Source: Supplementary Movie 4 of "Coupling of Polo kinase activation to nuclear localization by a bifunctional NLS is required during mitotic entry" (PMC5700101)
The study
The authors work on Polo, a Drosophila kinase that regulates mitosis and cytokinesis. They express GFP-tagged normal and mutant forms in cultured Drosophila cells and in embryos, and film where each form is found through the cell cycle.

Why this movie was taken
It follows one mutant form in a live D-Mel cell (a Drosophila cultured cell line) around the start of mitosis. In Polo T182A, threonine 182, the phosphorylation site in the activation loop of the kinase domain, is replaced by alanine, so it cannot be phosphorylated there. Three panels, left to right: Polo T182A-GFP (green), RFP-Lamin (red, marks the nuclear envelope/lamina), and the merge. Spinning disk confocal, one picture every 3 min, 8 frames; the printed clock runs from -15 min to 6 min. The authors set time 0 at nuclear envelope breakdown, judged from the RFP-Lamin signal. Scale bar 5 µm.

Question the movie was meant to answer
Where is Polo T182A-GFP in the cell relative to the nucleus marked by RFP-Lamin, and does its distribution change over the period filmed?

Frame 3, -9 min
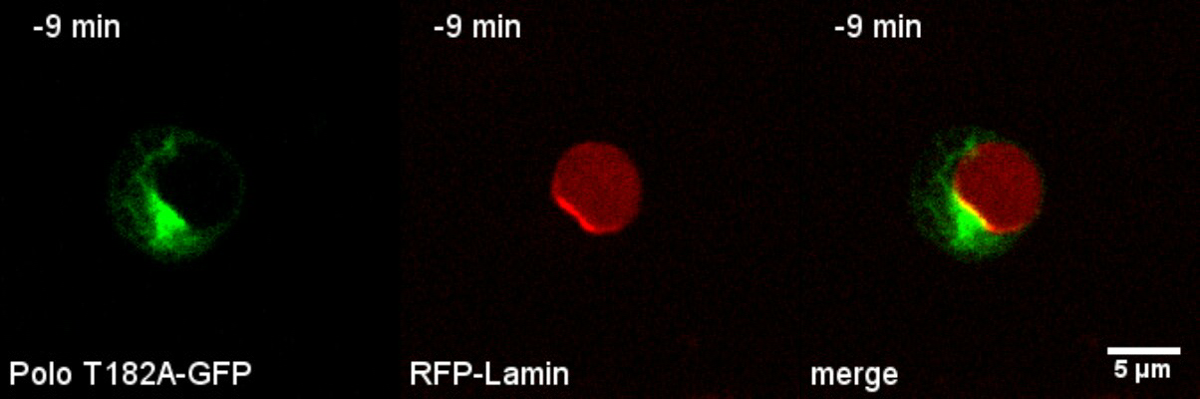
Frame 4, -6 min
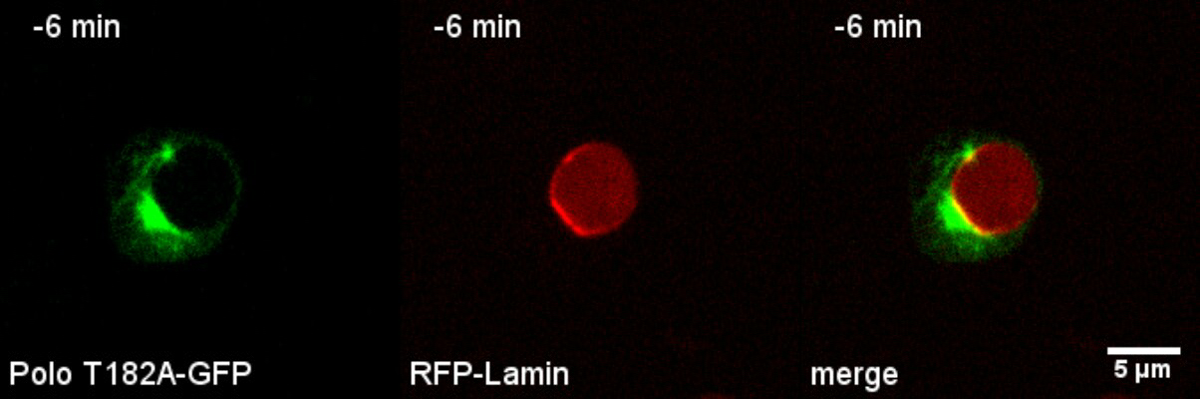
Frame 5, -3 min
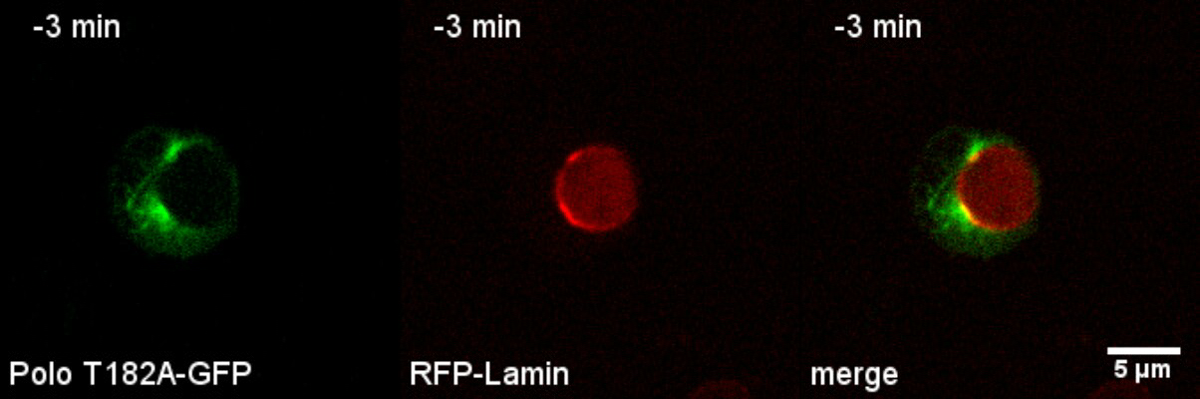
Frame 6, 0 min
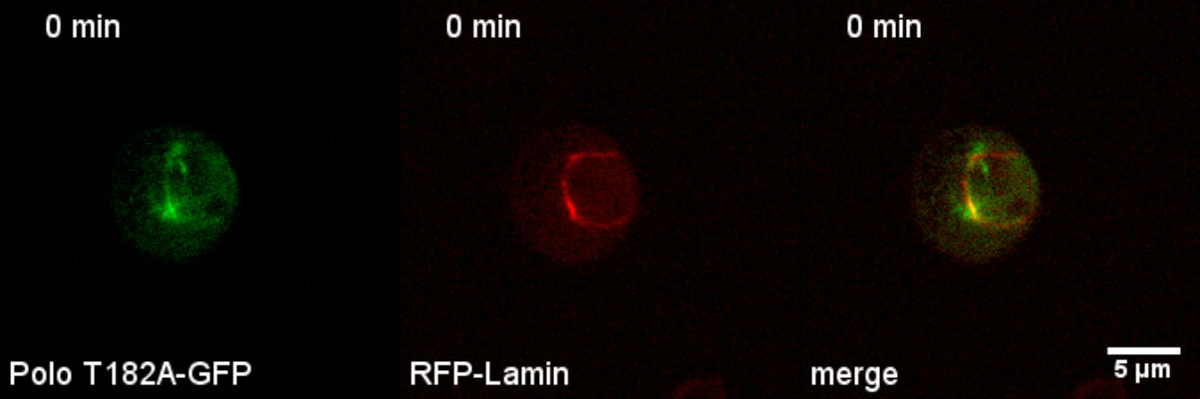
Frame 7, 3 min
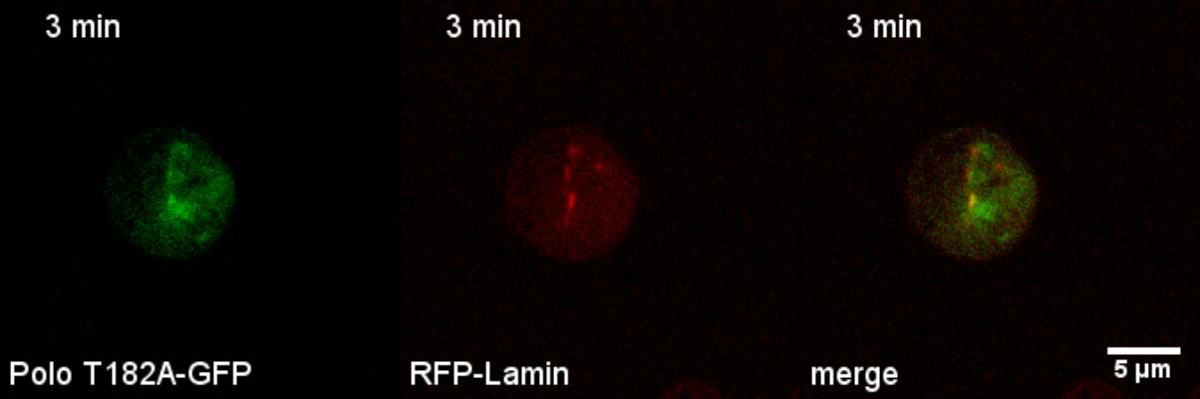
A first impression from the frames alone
Polo T182A loses its large perinuclear pool in the same interval that the nuclear barrier fails. Seen: up to -3 min much of the mutant sits in a bright wedge and strands. At 0 min the fibrous cytoplasm looks smooth, only a small star and strand remain, and diffuse signal fills the nuclear space. The notes explain entry by loss of the barrier, but the kinase also seems to have left its cytoplasmic anchor. Known: Cdk1 phosphorylation of Map205 and T182 phosphorylation of Polo can each release Polo from Map205. T182A cannot use the second route. Inference: release through Map205, mixing with a nuclear factor, or loss of interphase microtubules may coincide with breakdown, so tethering as well as blocked import could keep the mutant out earlier.

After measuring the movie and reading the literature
Mutant kinase pool fades as nucleus opens
In one optical plane of one fly cell, a Polo kinase that cannot be phosphorylated at T182 fades from a bright pool beside the nucleus and fills the nuclear space when the nuclear barrier fails, but the paper's own figure shows a large bright pool remaining at that time, so release from an anchor is not shown.

What cannot be tested comes first: there is no z-stack, tubulin channel, Map205 perturbation or FRAP, so whole-cell loss, microtubule identity and release from Map205 are all untested.

Polo T182A cannot be phosphorylated on its activation loop. The first reader saw its bright perinuclear pool vanish in the 3 minutes in which the nuclear barrier failed. In the one T182A cell filmed (1 of 1, one plane) the fading is real. Excess perinuclear GFP falls from 150k to 31k grey levels between -3 and 0 min, from 0.32 to 0.06 of cell signal, while the nuclear region rises from 0.12 to 0.51. Summed GFP is steady across the step and RFP-Lamin leaks in the same interval. The cytoplasmic smoothing is slight. A star, a strand and a second focus remain; two separating asters would look like this.

The source figure counts against the stronger claim. The T182A montage in Fig. 1b, probably this cell in another plane judging by nuclear dent and position, keeps a large bright star at 0 and a wedge at +3. Breakdown therefore does not abolish the pool in that cell. Since cell data were measured in a single in-focus plane, part of the fading here is probably reorganisation out of plane. Some true dispersal is still likely, because the nuclear gain is large and the in-plane total steady.

Fading is not special to T182A. A perinuclear pool falls in 3 of 3 other Polo cell movies, before printed time 0: wild type, T182D and Polo-RFP. These falls are imperfect controls: the wild-type pool partly recovers at -3, and the T182D and RFP counts later rise as nuclear dots and spindles appear. Only in T182A does the fall coincide with breakdown, in one cell. Kinase-dead Polo enters early with its mass still bright, so pool loss and entry need not go together.

Map205 release is plausible: Cdk phosphorylation of Ser283 is reported to free Polo at mitotic entry, and the authors state that T182A strengthens Map205-dependent sequestration. T182A,NLS7A, expected not to bind Map205, still stays out until about breakdown. Lack of import is thus enough for exclusion, though that form lacks its import signal, so tethering in T182A alone stays open.

Entry at breakdown is in the paper and plotted for ten cells. What is left as new is the size and timing of an in-plane fading in one cell. I rate barrier failure with aster reorganisation at about 60% and Map205 release as the main cause at about 25%. Z-stacks with tubulin, with Map205 depleted or S283A, would decide.

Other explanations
A. Release from Map205 by Cdk1, independent of T182 (about 25% as main cause). For: Ser283 phosphorylation of Map205 is reported to dissociate Polo at mitotic entry; T182A enhances Map205-dependent sequestration. Against: the montage keeps a bright pool at 0 and +3. Test needed and not possible here: Map205 depletion or S283A.
B. The nuclear space is a sink that drains an exchangeable pool (about 10%). For: in WT the mass falls as nuclear signal rises. Against: the montage; kinase-dead Polo enters early while a bright mass persists (Supp. Fig. 3a); WT mass partly recovers at -3. Test needed: FRAP.
C. Pure focus loss with no redistribution (about 5%). For: in-plane totals vary before -3. Against: lamin leak and nuclear filling.
Tethering as a cause of exclusion: not testable in this movie. T182A,NLS7A-GFP, expected not to bind Map205 and showing no large mass in 1 of 1 montage, is still outside at -3 and reaches centromeres near breakdown (Supp. Fig. 4a,b, n = 40). A lack of import is therefore enough; because that form lacks the NLS, a contribution of tethering in T182A alone is not excluded.

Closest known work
Nearest: PMC5700101 (source, opened in passages) has the same movie and reports entry at breakdown and stronger Map205 sequestration of T182A. PMC11682627 (opened in passages): Cdk-site Ser283 phosphorylation of Map205 dissociates Polo at mitotic entry; T-loop phosphorylation is a second route. Left as new: only the in-plane size and timing of the mass's fading, n = 1 cell. PMC3265468 and PMC11222656 seen as abstracts only (Aurora B/Polo at centromeres; tubulin concentrating in the nuclear volume at breakdown in C. elegans). The original Map205 papers were not found in my searches.

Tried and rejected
Bleaching or rescaling across the step (rejected: 469k to 478k). Loss starting at -6 (not resolved). Strong cytoplasmic smoothing (only 0.32 to 0.28). A loss unique to T182A (rejected: pools fall in 3 of 3 other Polo cell movies). The first segmentation had poor cell masks in frames 1-5; only its lamin intensities are used. Numerical comparison of Fig. 1b with the movie was not possible, as figure files are not on disk.

